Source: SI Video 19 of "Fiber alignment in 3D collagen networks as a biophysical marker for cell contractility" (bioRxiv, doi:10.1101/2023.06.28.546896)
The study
The authors embed cells in 3D fibre gels and image the fibre network around them. They test whether fibre orientation and fibre density near a cell can stand in for direct measurements of cellular traction force.

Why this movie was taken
It is one of the time-lapse movies of primary human hepatic stellate cells in collagen type I gel (1.0 mg/ml), here with two neighbouring cells. No drug treatment is mentioned. Cells are shown in blue and collagen in brown. Each frame is a maximum intensity projection of an image stack. The caption does not give the imaging mode; a related still stack (SI Video 13) used calcein for cells and second harmonic generation for collagen, so this is probably the same. Single panel. Frames are about 30 min apart; the printed clock, read as h:min:s, runs from 7:00:00 to 17:02:40, and imaging starts after 7 h of culture in collagen. Scale bar 100 µm.

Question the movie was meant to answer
What, if anything, changes over time in the two cells and in the collagen network around and between them?

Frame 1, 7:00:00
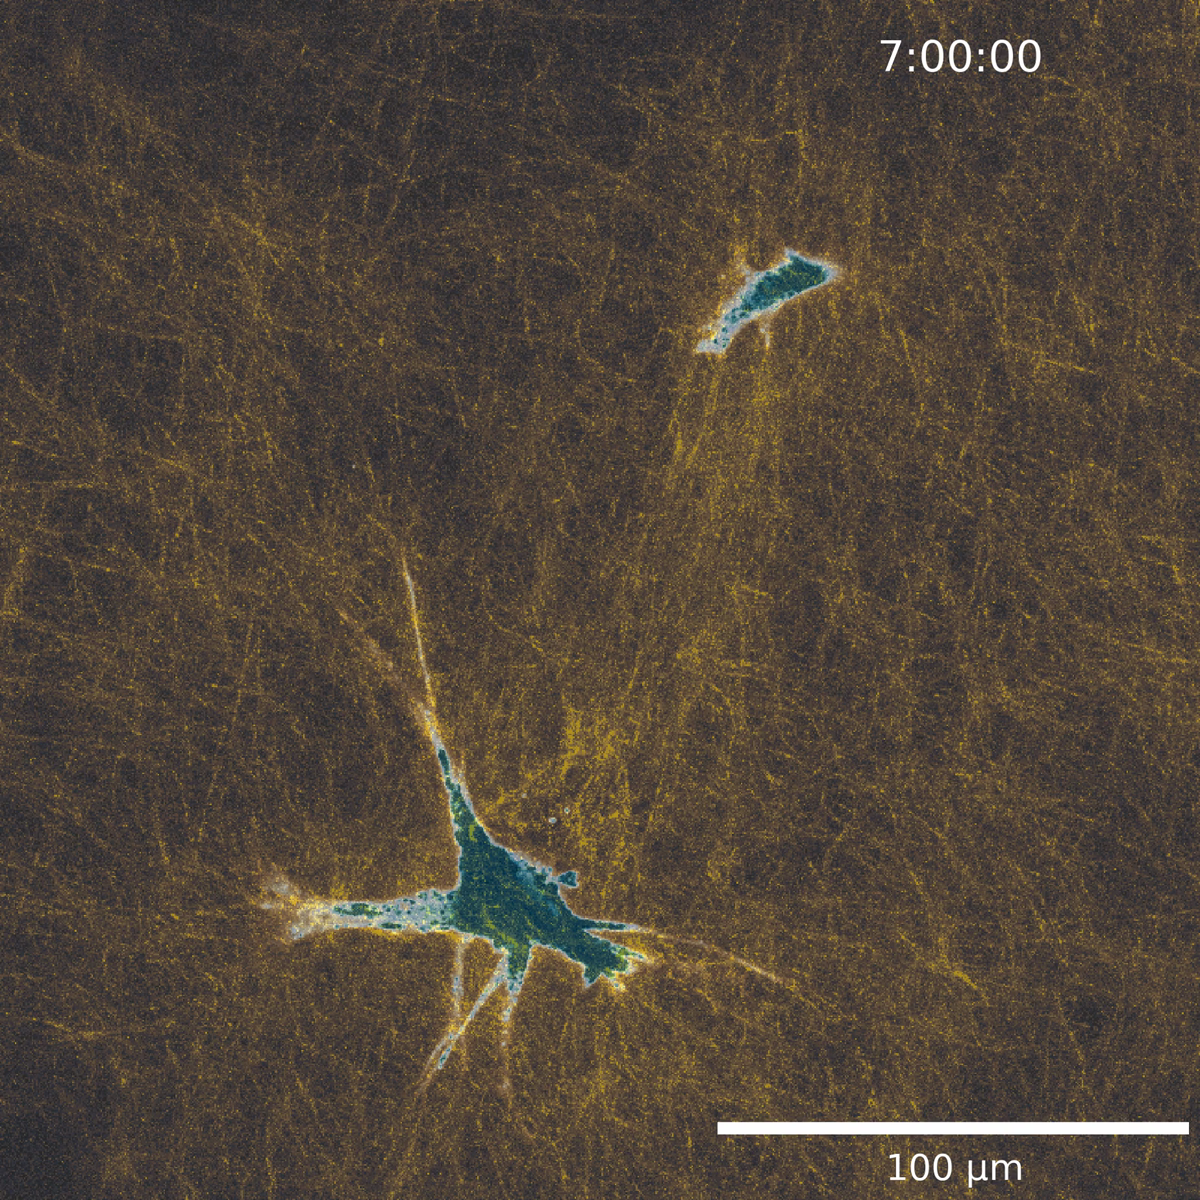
Two primary human hepatic stellate cells sit about 140 µm apart in a collagen I gel. In the liver, stellate cells store vitamin A. When injured or cultured on stiff surfaces, they become contractile, matrix-remodelling myofibroblasts. In fibrous gels, such cells generally grip fibrils through integrin adhesions and pull with actomyosin. Because fibrils stiffen and align under tension but buckle under compression, this pull can travel many cell diameters, reorienting fibres toward the cell and packing them around it. The experiment asks whether such orientation and density can report traction, and here what happens where two force fields may overlap.

After 7 h in the gel, the two cells differ in how far they have spread. The lower cell is already stellate, with a thin process about 60 µm long, a broad arm with a splayed tip and several finer extensions, each a likely anchoring site. Its neighbour is compact, roughly 30 µm long, with only short projections. The network is probably already under load: fibres between the cells form a diffuse, denser band running roughly along the line joining them, with a concentrated patch beside the larger cell's facing flank. One frame cannot separate cell-made alignment from gel texture set at polymerisation, nor show which cell pulls harder.

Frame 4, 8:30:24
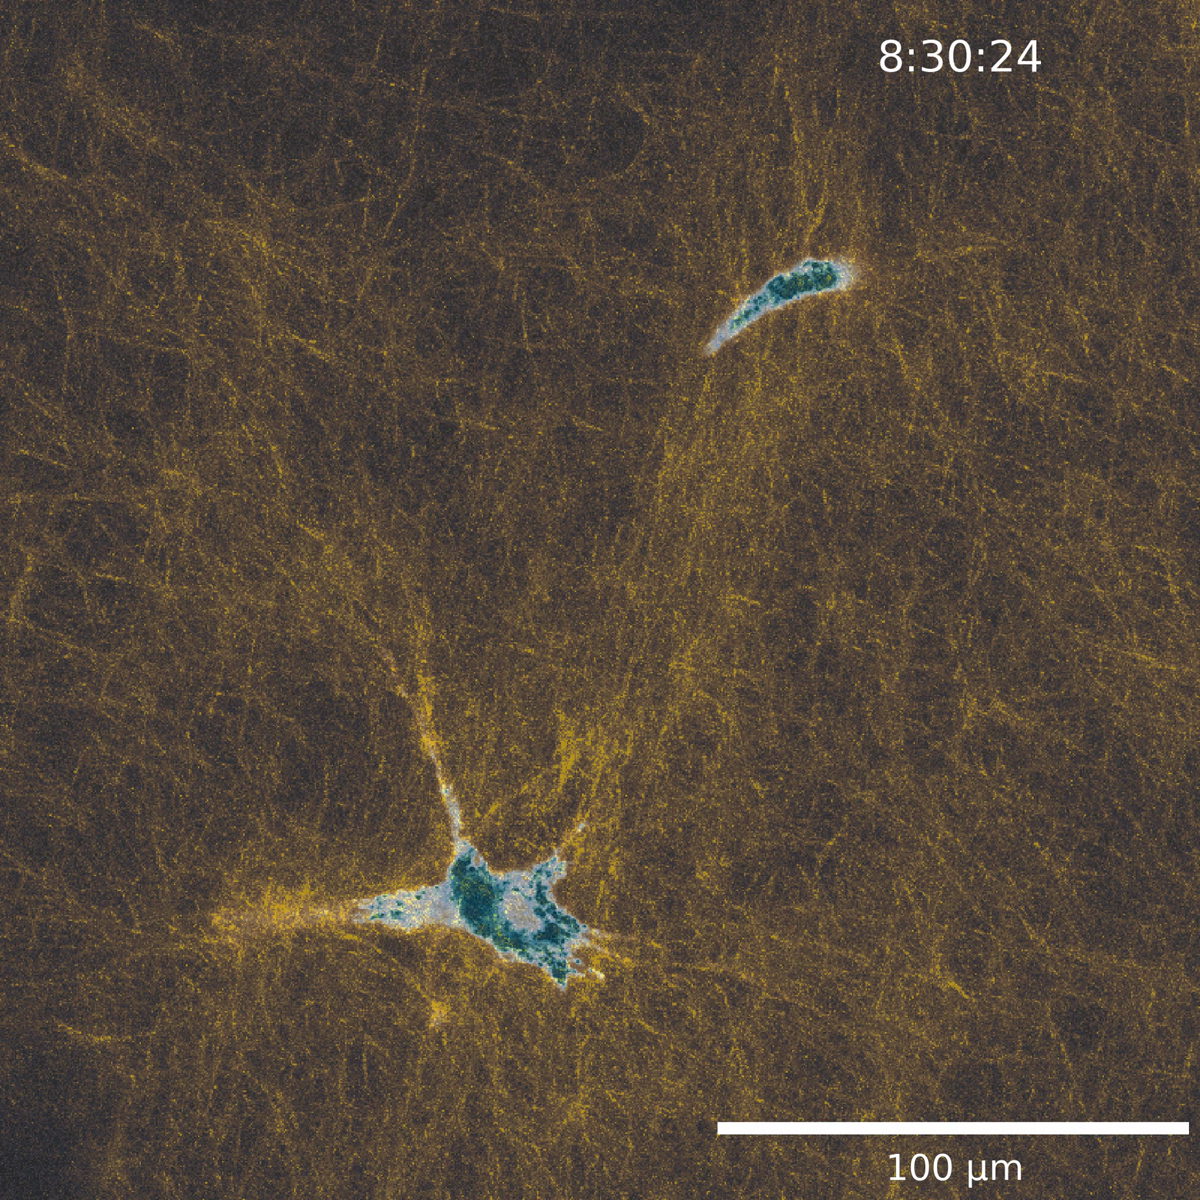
The larger stellate cell is reorganising its anchorage, withdrawing older arms while building a protrusion toward its neighbour. Its fine lower processes fade first and are gone by 8:00. The long thin process then shortens to a stub, and the broad arm tapers and draws back nearly 20 µm. Over the same period, a small bump on the facing flank grows into a prong with a fine tip pointing into the dense collagen patch. Adhesion turnover plus actomyosin contraction would probably produce this, though dimming of the cell signal, which now reveals a paler, probably nuclear oval, may exaggerate the loss of thin processes.

The withdrawn arms leave collagen behind: dense fibres along and beyond the broad arm's former tip, a strand along the thin process's path, and a small knot below the cell. This suggests that fibres were gathered at anchor sites and have not fully relaxed, although residual pull could also hold them. The neighbour slims slightly, and the band between the cells persists.

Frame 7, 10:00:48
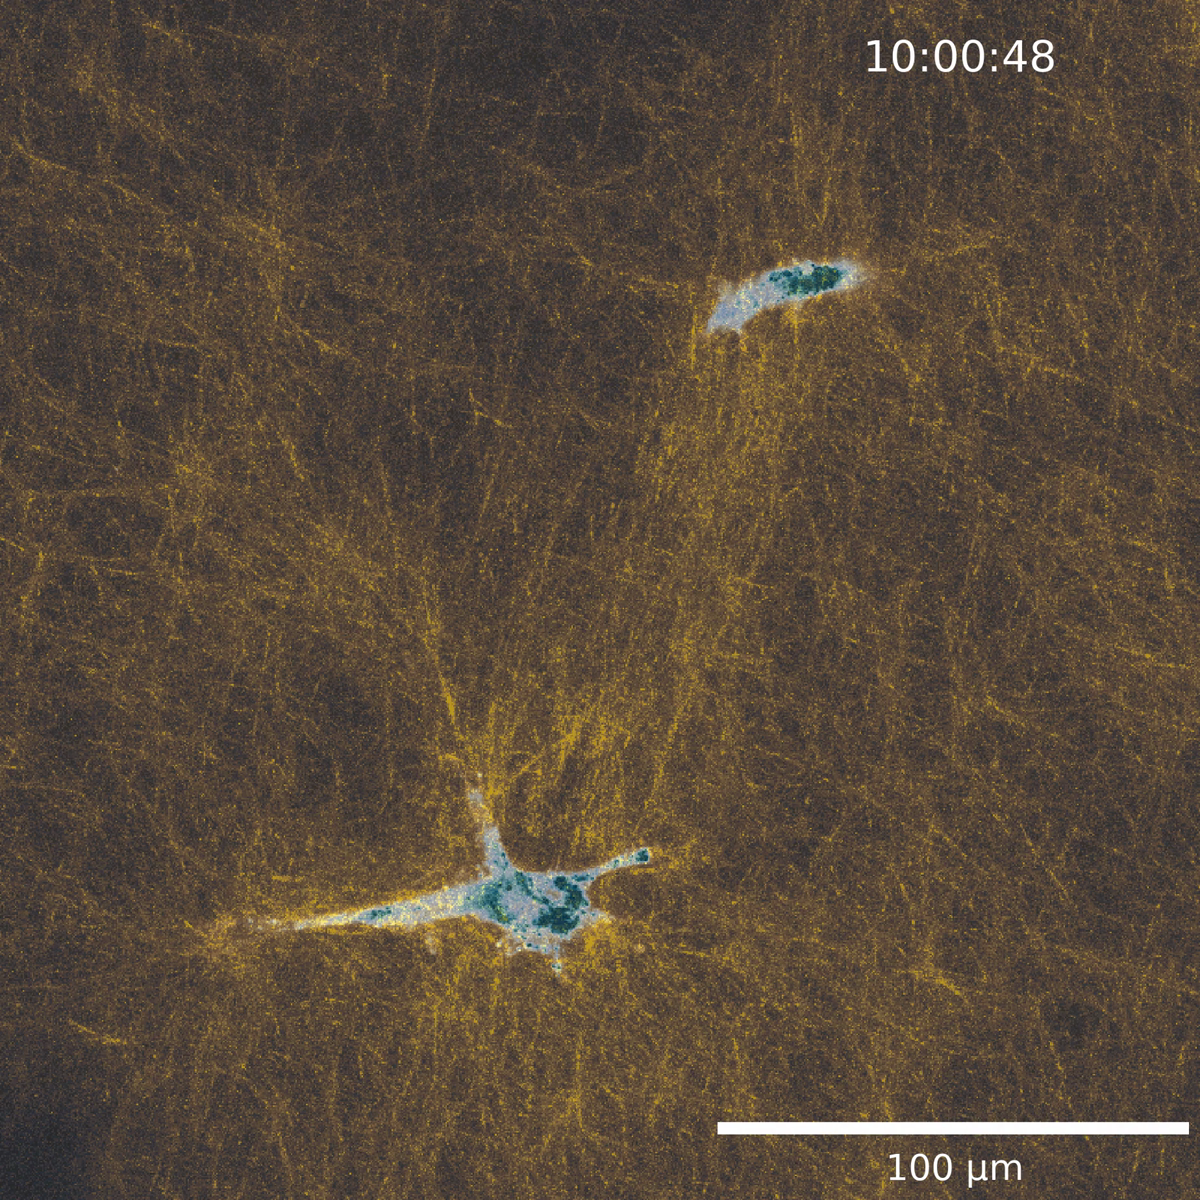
The larger stellate cell is re-extending an arm it had withdrawn, so the earlier retraction was temporary rather than a lasting shift toward its neighbour. From 9:00 the arm lengthens along the dense collagen it left behind, reaching by 9:30 roughly twice its earlier length as a slender taper. The packed, aligned fibres probably offer a ready, stiffer track for adhesion, though a persistent thin, dim tip could exaggerate the regrowth.

Meanwhile the opposite end of the body rounds up. The upper process thickens and shifts toward the facing flank, and its collagen strand shifts with it, consistent with fibres still attached and being pulled. The facing prong stays short until 9:30. By 10:00 an approximately 15 µm, blunt-tipped process stands there, angled beside the dense patch rather than into it.

The neighbour shortens its lower tip, then broadens it with short spikes facing the collagen band. That band looks somewhat denser near this end, suggesting, without proving, pull from both cells.

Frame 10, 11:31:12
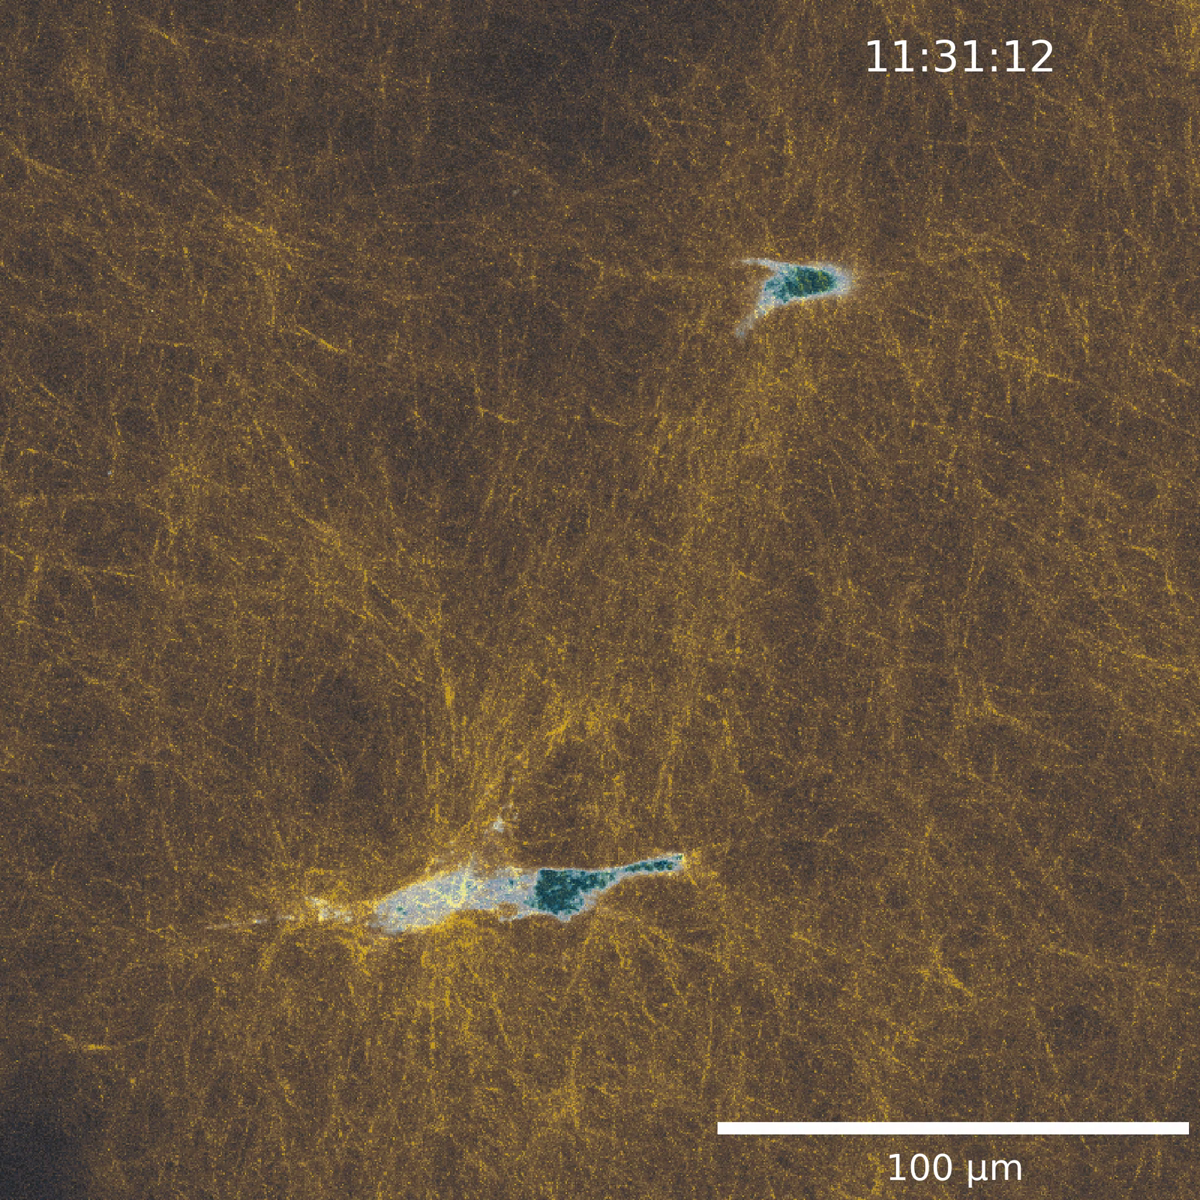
The larger stellate cell is shifting from a multi-armed to a mainly two-ended shape, redistributing its grip on the collagen. Its upper process shortens by 10:30 and separates in the projection by 11:00, leaving a small cell-signal remnant where fibres still converge, probably membrane left at an adhesion, though a link too thin to resolve is possible. The long arm becomes a thick, blunt lobe and its tip retracts roughly 15 to 20 µm, with faint traces left along the old collagen track. The re-extension was therefore brief. The process on the opposite side slowly lengthens.

Collagen condenses around the lobe, with fibres fanning below it, consistent with contraction gathering matrix inward; fibres seen across it may lie above or below.

The neighbour withdraws its broad band-facing tip by 11:00, then shows a fork of two thin projections. The band close to it looks weaker by 11:31, as reduced pull would predict, but persists. Some alignment thus outlasts individual anchors, or remaining tension still holds it.

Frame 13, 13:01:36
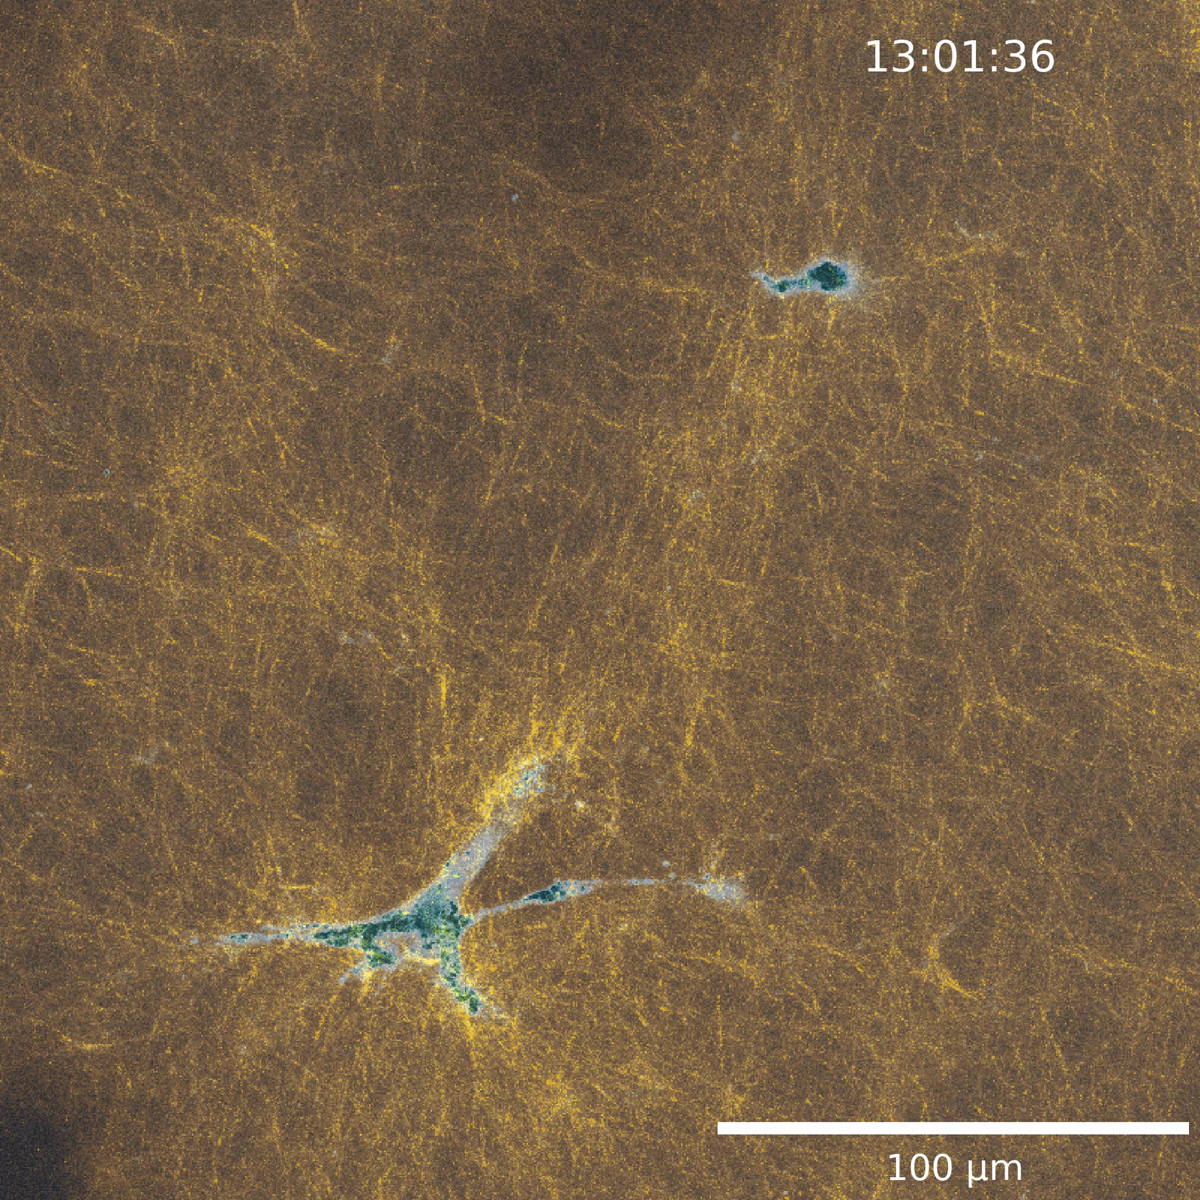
The larger stellate cell is anchoring itself in several directions again, so its two-ended shape was temporary. At 12:01 a short process reaches the site of the small remnant, supporting a retained attachment or a preferred track there. By 12:31 a much longer arm runs up the converging collagen toward the neighbour's side, and by 13:01 it is thick and about 33 µm long, with dense fibres sheathing its distal part and fanning from its tip. It probably follows aligned fibres while pulling more of them in.

Two branches grow below, the longer one into the collagen fan there. Cell signal shifts to the junction and the old-track arm, while the opposite process lengthens into a beaded thread with a splayed tip, probably as cytoplasm drains from a limb still anchored distally.

The neighbour loses its band-facing prong by 12:31 and ends compact with one sideways process. Yet the band remains clear beside it, weakening the earlier link between its projections and local band strength.

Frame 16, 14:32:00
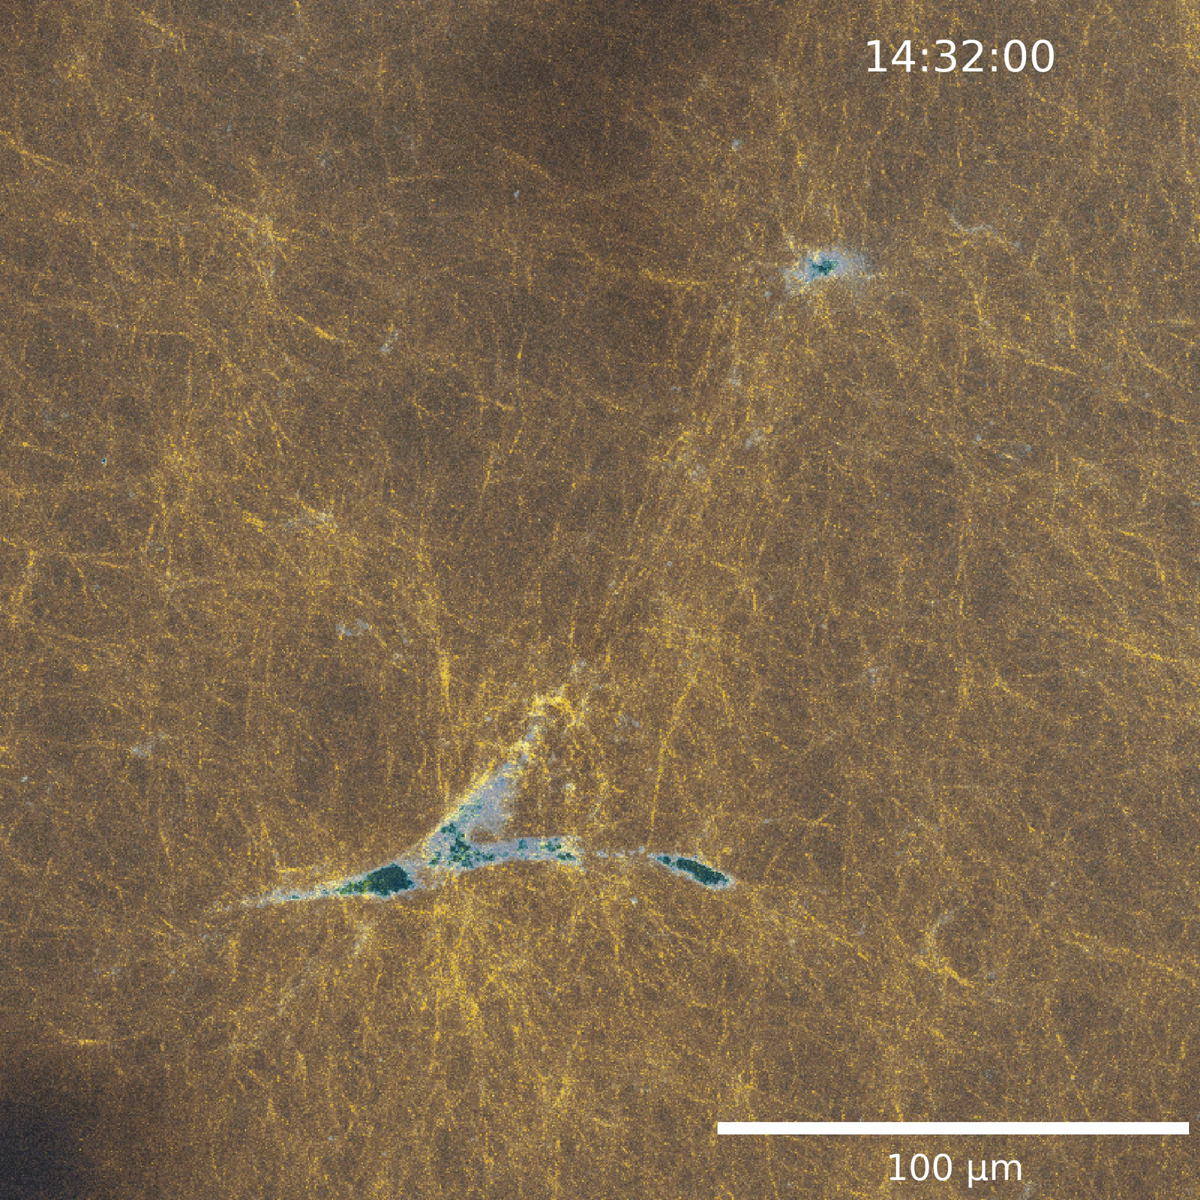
The larger stellate cell is giving up its grip below while building up a limb on its opposite side. Its lower branches shorten by 13:31 and are gone by 14:32, and the body's lower edge draws up with them. The collagen fan there loses about a quarter of its contrast but stays the densest patch around the cell, so fibres relax only partly when the anchors leave, though the rest of the cell may still hold some tension.

The beaded limb corrects my drainage idea: its bead disappears by 13:31 as the tip brightens, then becomes a compact, roughly 17 µm body, so cytoplasm probably flowed outward. A thick process then grows along the thread toward it; only a faint beaded link remains, so partial detachment is possible.

The upper arm advances only about 4 µm by 13:31, then thins to a broken trail, leaving a collagen cap around its tip.

The neighbour is already dimming at 13:31 and loses its sideways process between 14:01 and 14:32, perhaps by leaving the imaged depth or losing dye. The band between the cells persists but stands out less beside the neighbour, as weaker pull at that end would predict.

